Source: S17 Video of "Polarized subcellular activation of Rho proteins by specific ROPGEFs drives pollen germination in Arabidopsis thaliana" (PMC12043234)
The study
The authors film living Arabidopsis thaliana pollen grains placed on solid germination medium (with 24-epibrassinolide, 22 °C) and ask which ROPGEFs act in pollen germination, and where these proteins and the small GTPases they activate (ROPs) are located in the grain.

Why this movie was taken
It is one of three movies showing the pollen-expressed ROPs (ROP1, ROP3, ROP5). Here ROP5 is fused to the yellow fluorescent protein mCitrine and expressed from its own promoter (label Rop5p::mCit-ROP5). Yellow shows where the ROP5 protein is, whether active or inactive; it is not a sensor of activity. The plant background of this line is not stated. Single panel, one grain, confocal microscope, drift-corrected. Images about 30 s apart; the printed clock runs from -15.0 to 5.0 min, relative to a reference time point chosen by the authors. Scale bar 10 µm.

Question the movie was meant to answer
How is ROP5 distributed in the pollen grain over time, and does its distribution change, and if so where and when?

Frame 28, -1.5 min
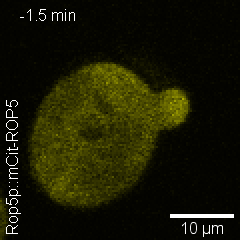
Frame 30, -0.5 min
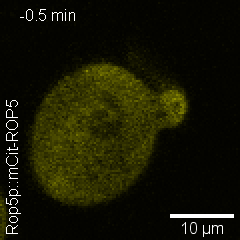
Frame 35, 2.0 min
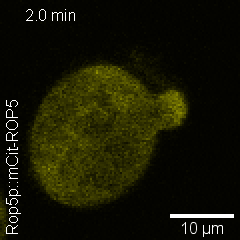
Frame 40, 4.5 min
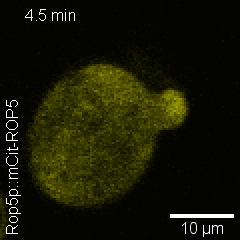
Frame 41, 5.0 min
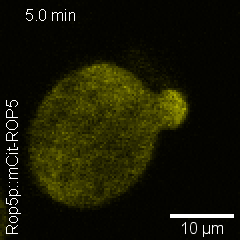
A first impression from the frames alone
ROP5 rebuilds a front cap while the tube does not lengthen. Seen: after the leak the bulge is dim and patchy. From about 1.0 to 5.0 min mCit-ROP5 gathers into a deep front cap that brightens much more than the grain average, with no measurable apical advance. Inference: polarised delivery or retention can proceed apart from extension. The cell may be restocking a secretory tip while turgor recovers, or repairing weakened wall. Passive clearing of vacuoles from the tip and absence of exine over the bulge could contribute.

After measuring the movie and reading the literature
Leaky pollen bulge refills without growing longer
In one pollen grain, a young tube sprang a leak and lost much of its fluorescent ROP5, and its little bulge then brightened again over about five minutes with almost no lengthening; returning cytoplasm is the likelier cause, but special delivery of ROP5 to the front was not tested.

What caused the refilling is untested: no free fluorescent protein, vesicle marker or z-stack was filmed through such a leak, and only one ROP5 grain was available. What was seen is solid for that grain.

A tube bulges out between -3 and -2 min, leaks between -2 and -1 min and retracts slightly. ROP5 signal falls across the cell. From 0 to 5 min the front of the bulge brightens from 82 to 122 units while the grain average stays near 52. About three quarters of the rise was done by 4 min with no advance of the edge. Both edge measures then move out about one pixel (0.16 um) in the last two minutes or less, so the very start of regrowth cannot be excluded. The same measure catches the earlier outgrowth of 20 pixels.

The reader's 'front cap' needs narrowing. The rear of the bulge rises as much as the front, so front/rear stays near 1.4, and the grain next to the bulge recovers too, while mid-grain does not. The gain is largest one to two micrometres deep, without a distinct membrane rim. The bulge was already bright before the leak. This favours returning cytoplasm.

Several measurements go the other way. Relative to the grain, the front ends above its pre-leak value (2.32 against 1.92), and its bias over the rear is stronger than before the leak (1.38 against 1.16). ROP5 and the unruptured ROP1 tube reach about 2.9-3.0 times the grain, where GEF12 and GEF13 reach 2.0-2.1, in unmatched grains. GEF12's tube also ruptured and did not refill in the two minutes filmed. The external cloud fades but rises a little in the last frame, so resealing is weakly supported. Vacuole clearing contributes, since dark patches vanish, but the brightest cytosol also brightens. I put returning cytoplasm at 60% and polarised ROP5 delivery at 25%.

The authors' Fig 4B kymograph plots the event: flash, drop, rebuilding at the tip. The text read gives only a moderate cytosolic increase without membrane association. The nearest paper opened, PMC4404733, reports vesicle-associated ARO1-GFP building up at the front of the bulge during the normal growth lag in 21 of 27 tubes. What remains new is the circumstance: the same kind of build-up for ROP5, after a leak, in one grain.

Verdict: observation confirmed; refilling largely without extension shown in one grain; delivery, turgor recovery, wall repair and ROP activity not shown.

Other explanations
Polarised delivery or retention of ROP5, for example on vesicles (about 25%). For: overshoot of front/grain and stronger front bias than before the leak; brightest-front to brightest-grain ratio 1.43 to 1.82; both ROPs above the GEFs; ARO1-GFP vesicles build up in the bulge in the normal lag. Against: rear and upper grain rise too; no distinct membrane signal; no vesicle marker.
Focus or thickness change (about 10% as main cause). For: single plane, in-plane total up 8%. Against: mid-grain flat, outline within 1 px.
Vacuole clearing (about 5% as sole cause, likely contributes). For: dark patches at -1.0 to 1.0 min disappear. Against: the brightest front pixels also rise (90th percentile 93.8 to 132).
Lack of exine over the bulge: constant in time, could bias the level but not make a rise (inference).
Bleaching or display scaling: does not fit, as mid-grain and opposite pole stay nearly flat.
Wall repair or ROP activity: not tested by any signal here.

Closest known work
PMC4404733 (opened), the nearest: germinating Arabidopsis pollen. In the growth lag after bulging, vesicle-associated ARO1-GFP strongly increases at the distal end of the bulge in 21 of 27 tubes, its maximum 9 min before peak elongation; in a rare bulge the signal rises, then falls and growth arrests. Same: build-up at the front of a bulge ahead of fast elongation. Differs: another protein, no leak, 3-min frames, bulge still expanding. Left as new: the same kind of build-up for ROP5, after a leak, in one grain.
PMC6473103 (opened): moss ROP1; much plant ROP is cytoplasmic, presumably with GDI; a 3xVENUS tag gave only diffuse cytoplasm. No leak.
Not opened, search result only: PMC10813580 (N-terminal tag impairs moss ROP4 and its membrane localisation); PMC6030205 (apical active ROP1); PMC5942846 (REN1 RopGAP on apical exocytic vesicles).
Ten or fewer searches of open titles and abstracts found no ROP re-enrichment after a sublethal pollen-tube leak; absence there is weak evidence.

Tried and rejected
First bulge mask was centred too low and replaced by one centred on the bulge; both gave the rise, only the latter is used. Frame repeats, saturation and bleaching checked, none explains it. Distinct membrane rim: not seen. Increase of front/rear from 0 to 5 min: not seen, though it is above its pre-leak value. GEF13 as a second leak control: faint haze is present from the start of the stretch measured and does not rise above that, so it cannot serve. First script failed on an import.

